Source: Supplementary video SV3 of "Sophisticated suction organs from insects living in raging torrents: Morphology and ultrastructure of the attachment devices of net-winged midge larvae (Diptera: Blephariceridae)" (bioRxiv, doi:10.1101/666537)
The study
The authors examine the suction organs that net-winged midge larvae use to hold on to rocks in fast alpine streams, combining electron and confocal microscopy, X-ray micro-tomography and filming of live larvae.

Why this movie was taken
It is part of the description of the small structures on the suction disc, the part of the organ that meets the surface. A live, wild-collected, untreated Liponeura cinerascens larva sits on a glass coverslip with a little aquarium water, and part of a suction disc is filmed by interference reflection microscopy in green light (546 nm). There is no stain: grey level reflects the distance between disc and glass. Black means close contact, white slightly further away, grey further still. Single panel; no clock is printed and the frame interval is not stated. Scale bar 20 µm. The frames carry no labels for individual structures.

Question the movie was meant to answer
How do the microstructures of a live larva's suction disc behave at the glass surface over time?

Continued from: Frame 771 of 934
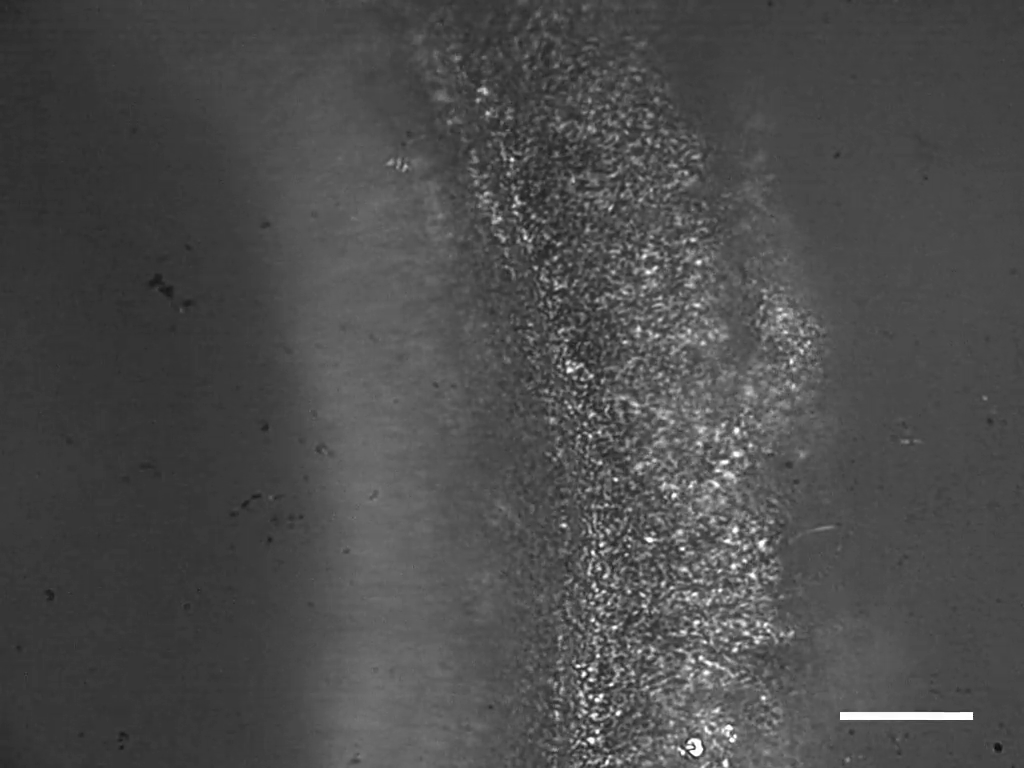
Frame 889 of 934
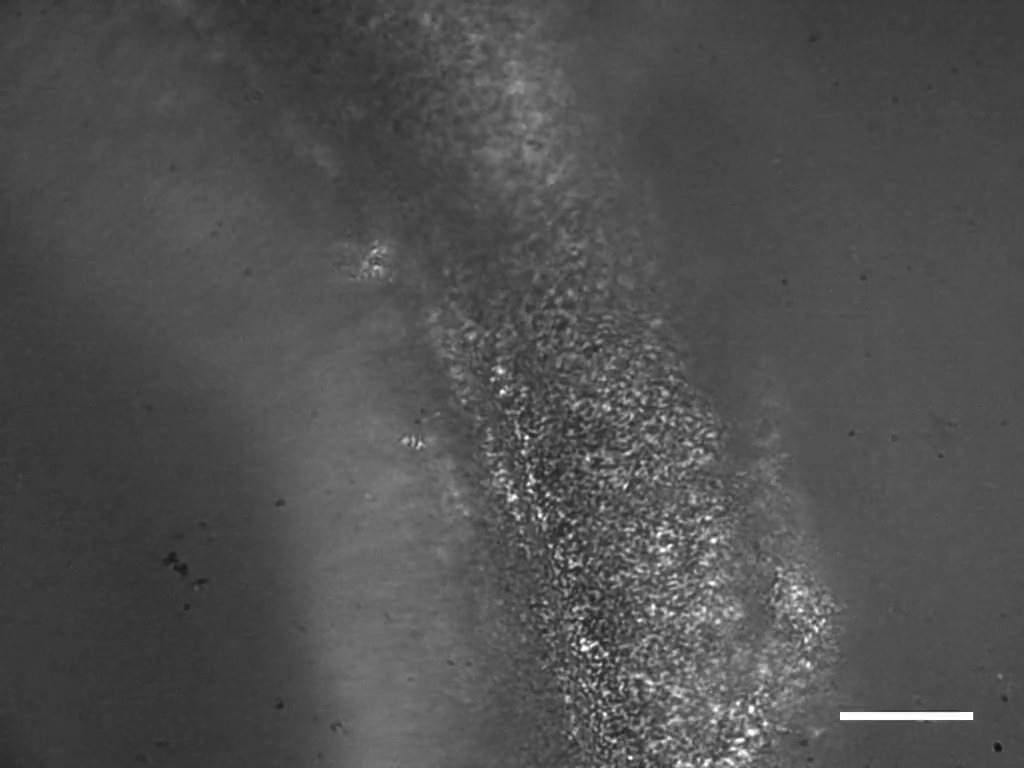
The disc keeps its hold, but its contact changes from crisp to diffuse around the newly exposed curve. The preparation travels about 42 µm along the margin, most of it early, then rests. Spines, the outer patch beyond the smooth bay and particles beneath the raised interior all move equally, so the disc has not crawled or slipped.

In the new sector, distinct microtrichia give way to a blurred, hazy belt with a dark lane inside it. The cuticle there probably stands further off the glass, with few or no tips in close contact; in interference contrast, that darkness need not mean contact. It stays this way through the rest, so it looks like a lasting misfit, not a front of release, and a small focus difference could exaggerate it.

During the rest, two more pulses pass, near frames 813 and 875, again about 63 frames apart. At each, the sparse inner rows and the border of the hazy sector rearrange within about ten frames, then creep back by some tenths of a micrometre, and the outer patch briefly sharpens. Dark particles and the densest contacts do not move, so neither stage movement nor focus drift explains it. The same steady pulse thus reaches loosely pressed spines wherever they lie.

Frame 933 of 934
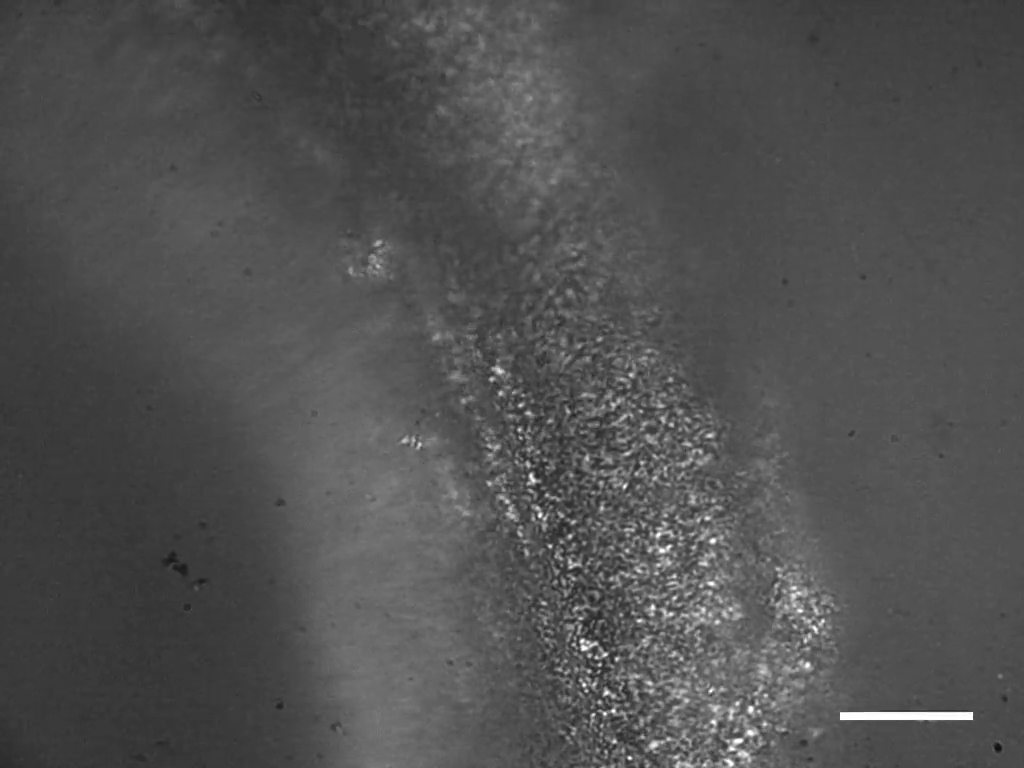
The disc stays attached to the end, and because the glass is at rest here, its own small movements can be read directly. Dark particles under the raised interior and the striped particle beside the inner row hold still, yet at the border between crisp and hazy contact the inner-row microtrichia dim and soften in mid-interval while creeping by roughly 0.7 µm. By the end, bright contacts are back in nearly the same places, while the denser contacts further along the band and the patch outside the smooth bay largely keep their arrangement.

The cuticle at this border probably rises or flexes slightly and settles again, changing the gap under the spines; the still-sharp particles argue against focus drift as the whole cause. A bright cluster near the row's end also changes its speckle, so it may touch the moving cuticle rather than lie only on the glass. The hazy sector gains no lasting contact, which supports a stable misfit. No abrupt jolt occurs, as expected if the interval lies within one beat: this slow change looks like the recovery from the pulse near frame 875, and piston movement is not in view.

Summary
A Liponeura larva holds on with ventral suction discs. In blepharicerids, muscles pull a piston to lower the chamber pressure, while a rim seals the disc and its microtrichia resist sliding; a fringe layer lies outside the seal (PMC8565926). Here one disc stayed on the glass throughout (frames 1-933; no clock, so frames stand for times), without visible peeling, crawling or slip. The large shifts (parts of frames 151-305, 395-541 and 599-801) carried spines, particles and outside marks together, so they were probably stage movements that surveyed the disc's circumference.

The survey showed a ring of microtrichia near the glass around an interior that is probably raised over water. Contact varied around the ring: dense at frame 1, patchy on the flank at frame 295, split into two tracks at 429, indented by bays at 531, and diffuse at 889-933. The disc was also pulsed at a steady rhythm: near frames 54, 117, 181, 245, 308, 372, 560, 687, 750, 813 and 875, loosely pressed spines rearranged abruptly, then crept back by about 0.5-1 µm. The spacing is about 63 frames, and beats missing from the series fall during stage moves. Dense contacts and particles on the glass stayed still.

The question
The movie answers it partly. On smooth glass, the microtrichia of the attached disc mostly hold their arrangement, with many tips close to the surface and others slightly further away (frames 1-119). The changes are local, reversible and rhythmic: the flank jolts and recovers in every beat seen up to frame 372, and the spur, outer patch and sparse inner rows follow the same beat between 560 and 875, with a slow recovery to 933.

The movie does not show attachment, release, interlocking with roughness or an intact seal. Chamber pressure and piston are unseen, stage moves blur many spines, and no frame interval is given, so the beat cannot be turned into a rate. Different sectors were also seen at different times.

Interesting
First, a regular pulse moves loosely pressed spines while dense neighbours hold (54-372, 560-875). I am confident of the rhythm, because it recurs in several sectors with the glass at rest, but not of its cause. A heartbeat pushing body fluid is my best guess; regular muscle contraction is the alternative. Imaging with simultaneous heartbeat recording, compared with anaesthetised larvae and detached discs, would separate these.

Second, contact is uneven around the disc, with bays and touchdown further out (531-535, 771-933). The outer, folded part is probably the fringe, so its gaps need not break the seal. I am confident of the unevenness within each rest, but not of the structure or function. Whole-disc imaging at several wavelengths, with a dye leakage test, could check.

Third, a bright ring-edged object lies in the outer belt beside sparser contacts and curved streaks, while the inner row continues past it (653-771). If it is trapped grit, the disc may tolerate particles by deforming locally. Confidence is low, since it could be part of the disc. Adding beads of known size and measuring detachment force would test this.

